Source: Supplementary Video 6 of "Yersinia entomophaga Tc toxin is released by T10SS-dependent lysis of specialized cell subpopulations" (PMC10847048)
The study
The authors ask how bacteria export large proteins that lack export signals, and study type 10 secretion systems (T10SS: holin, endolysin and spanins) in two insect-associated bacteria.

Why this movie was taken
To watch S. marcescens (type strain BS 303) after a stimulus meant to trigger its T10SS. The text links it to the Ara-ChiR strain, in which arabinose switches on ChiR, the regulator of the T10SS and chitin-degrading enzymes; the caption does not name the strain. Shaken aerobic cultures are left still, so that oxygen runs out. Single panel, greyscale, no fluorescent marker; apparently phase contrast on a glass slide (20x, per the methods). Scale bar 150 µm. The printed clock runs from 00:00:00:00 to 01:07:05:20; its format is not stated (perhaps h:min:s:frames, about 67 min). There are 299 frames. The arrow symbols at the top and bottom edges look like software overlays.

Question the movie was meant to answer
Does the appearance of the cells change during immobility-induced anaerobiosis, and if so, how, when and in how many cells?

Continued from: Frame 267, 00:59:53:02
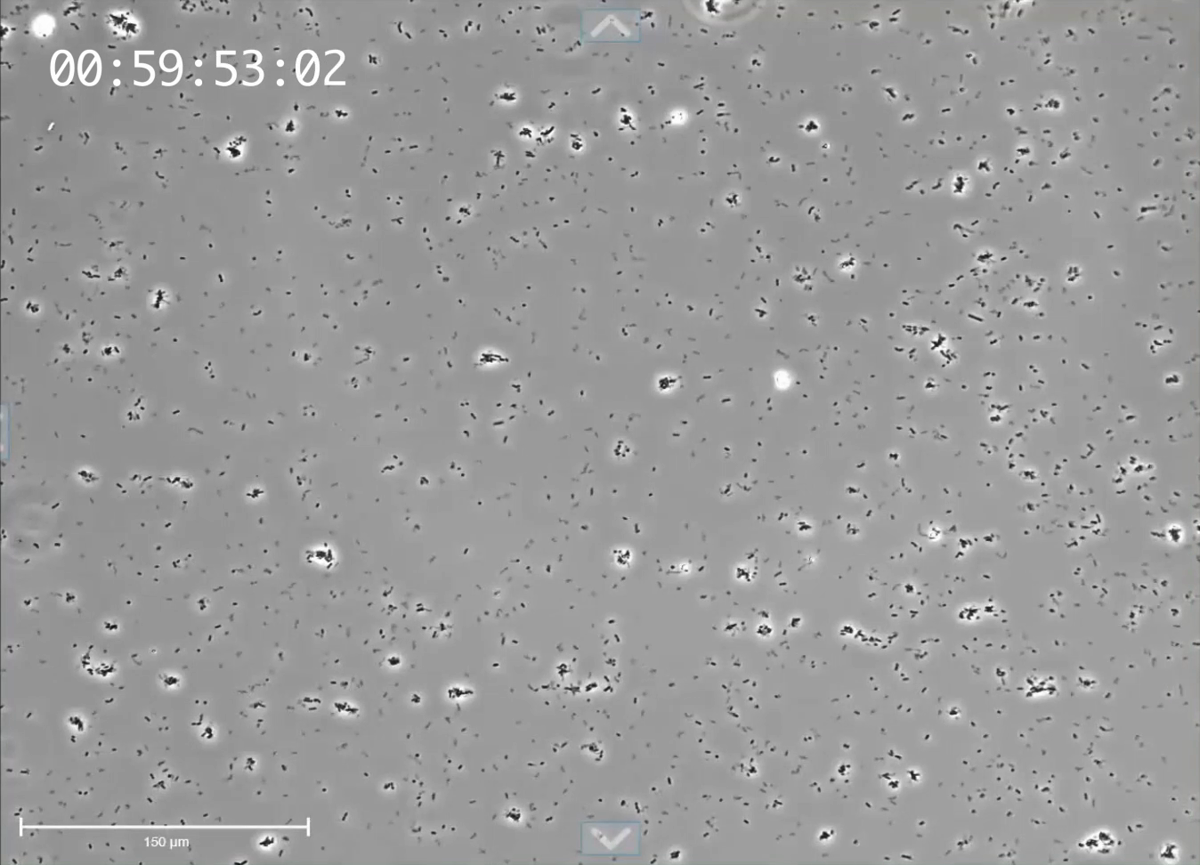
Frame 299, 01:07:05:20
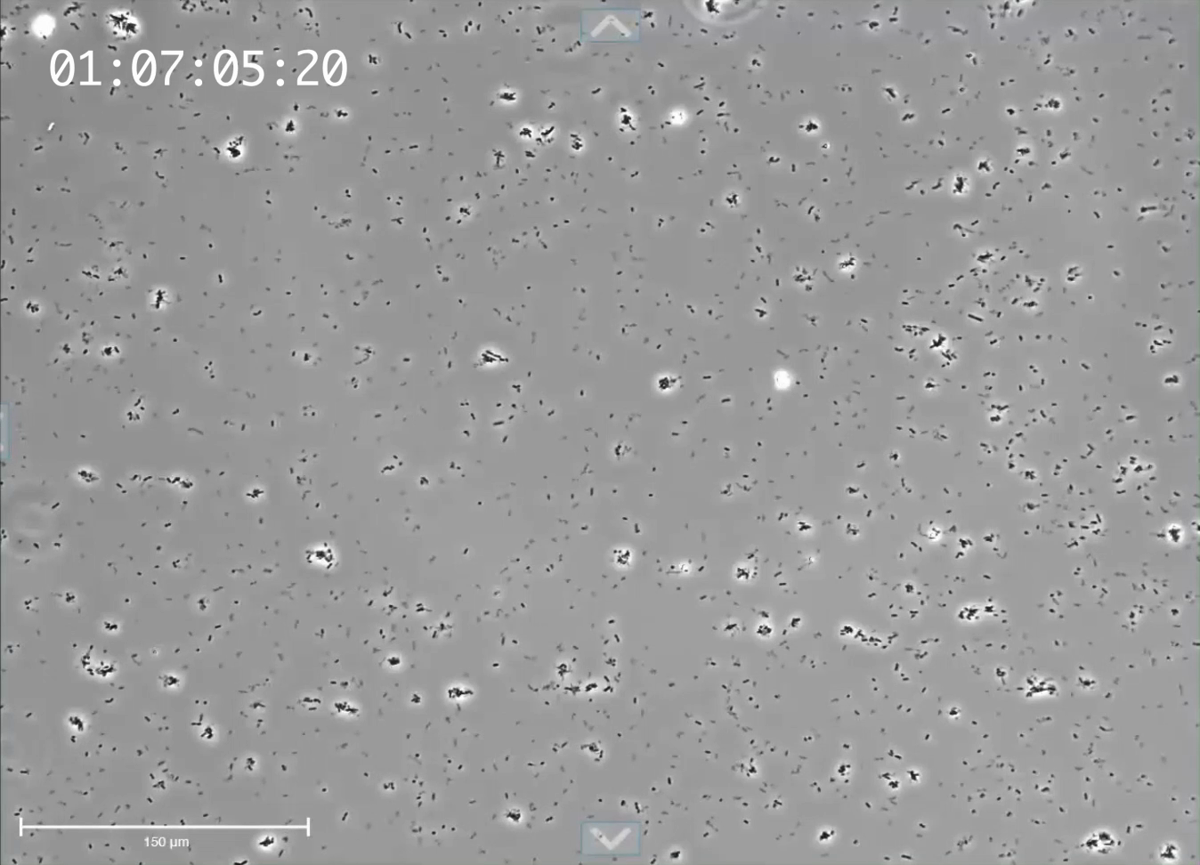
The *S. marcescens* population ends the movie with lysis still slowing: only about 4% of isolated cells collapse in the last seven minutes, and the remaining dense cells mostly keep their rod shape. Most of the few that do collapse are dense and nearly round just before. A ring-like clump near the middle of the field loses its members one after another and much of its halo, while nearby rods and compact clumps stay dark, so sharing a clump does not make cells fire together.

Over about 67 minutes, if the clock reads that way, the response is gradual and staggered in the population but sudden in each cell, and about 60% of isolated cells become ghosts. In other work, overexpressing the chitinase regulator put more than 60% of *S. marcescens* cells into the producing state (reviewed in PMC10109510), so cells armed by ChiR could account for a fraction this large, if this is the induced strain. That would fit holin firing at different moments in cells carrying different amounts of lysis proteins, but neither expression, oxygen nor membrane potential is measured. Ghosts persist, so envelopes empty without disintegrating. Without a strain lacking the T10SS for comparison, this movie alone cannot separate T10SS lysis from another lytic death.

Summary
Serratia marcescens* carries a T10SS whose holin, endolysin and spanins can breach the inner membrane, wall and outer membrane in turn. Stillness should let respiration exhaust oxygen and may weaken membrane potential, which could fire the holin; neither was measured. Reading the clock as h:min:s, nearly all rods are dense at 0 min and almost none has changed by 8 min. From then on, single cells collapse abruptly: each goes from dense to pale in about half a minute and stays pale. Among about 800 isolated cells, the cumulative share is about 6% by 17 min, 18% by 26 min, 31% by 34 min, 40% by 43 min, 50% by 51 min and 60% by 67 min, fastest between about 17 and 43 min and slowing later. Many of these cells first shorten and round up while still dense, whereas cells that survive keep their rod shape. Ghosts mostly stay in place, often bent or angular. A slow defocus, reset near 42.5 min, greyed many intact cells before that time and should not be read as leakage. The system therefore lyses cell by cell, suddenly in each cell and without a burst in the population.

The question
Largely answered for appearance. Cells change in two visible steps: dense rods shorten or round in many cases (length-to-width falls from about 2 to about 1.3 in those that later collapse), then lose their density abruptly. Losses begin in earnest after about 8 min, continue to the end and reach about 60% of isolated cells; about 40% stay dense. The frames at 0, 43, 51 and 67 min show this best, because focus is good. In the companion movie of *Y. entomophaga* lysis, dense rods likewise turn into thin, pale, wavy bodies and clumps lose their halo, but nearly all cells respond. Without a T10SS mutant, an uninduced or aerated control, or an oxygen reading, this movie cannot show that anaerobiosis or the T10SS caused the change.

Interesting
First, dense rounding precedes many collapses: of cells still dense near 43 min, about 55% of the round ones but 24% of the rods lysed by the end. In phage lambda, cells without spanins become spheres once the wall is cut (PMC10865782), so the round stage may be a cell waiting for its outer membrane to fail. Confidence is moderate for the association and low for the cause, since cytoplasmic shrinkage or tipping could mimic it. Imaging membrane and wall dyes in strains lacking endolysin or spanins would test this.

Second, abrupt losses occur at nearly the same pace across the field, so a strong oxygen gradient does not seem to set their order; the apparent earlier paling on one side was defocus. Cell-to-cell differences in lysis proteins are a likelier cause of the staggering. Confidence is moderate. A ChiR-dependent reporter with a membrane-potential dye would show whether level or threshold predicts the moment of lysis.

Third, clumps keep more of their dark area (about two thirds) than scattered cells (about one third), and surviving rods do not lengthen (about 2.8 µm at start and end). Clumped cells may express less or be protected, and survivors may be energy-limited. Confidence is low for the clumps, because overlapping cells look darker anyway, and moderate for the absence of growth. Confocal imaging with an integrity dye, with and without oxygen and arabinose, would test both.

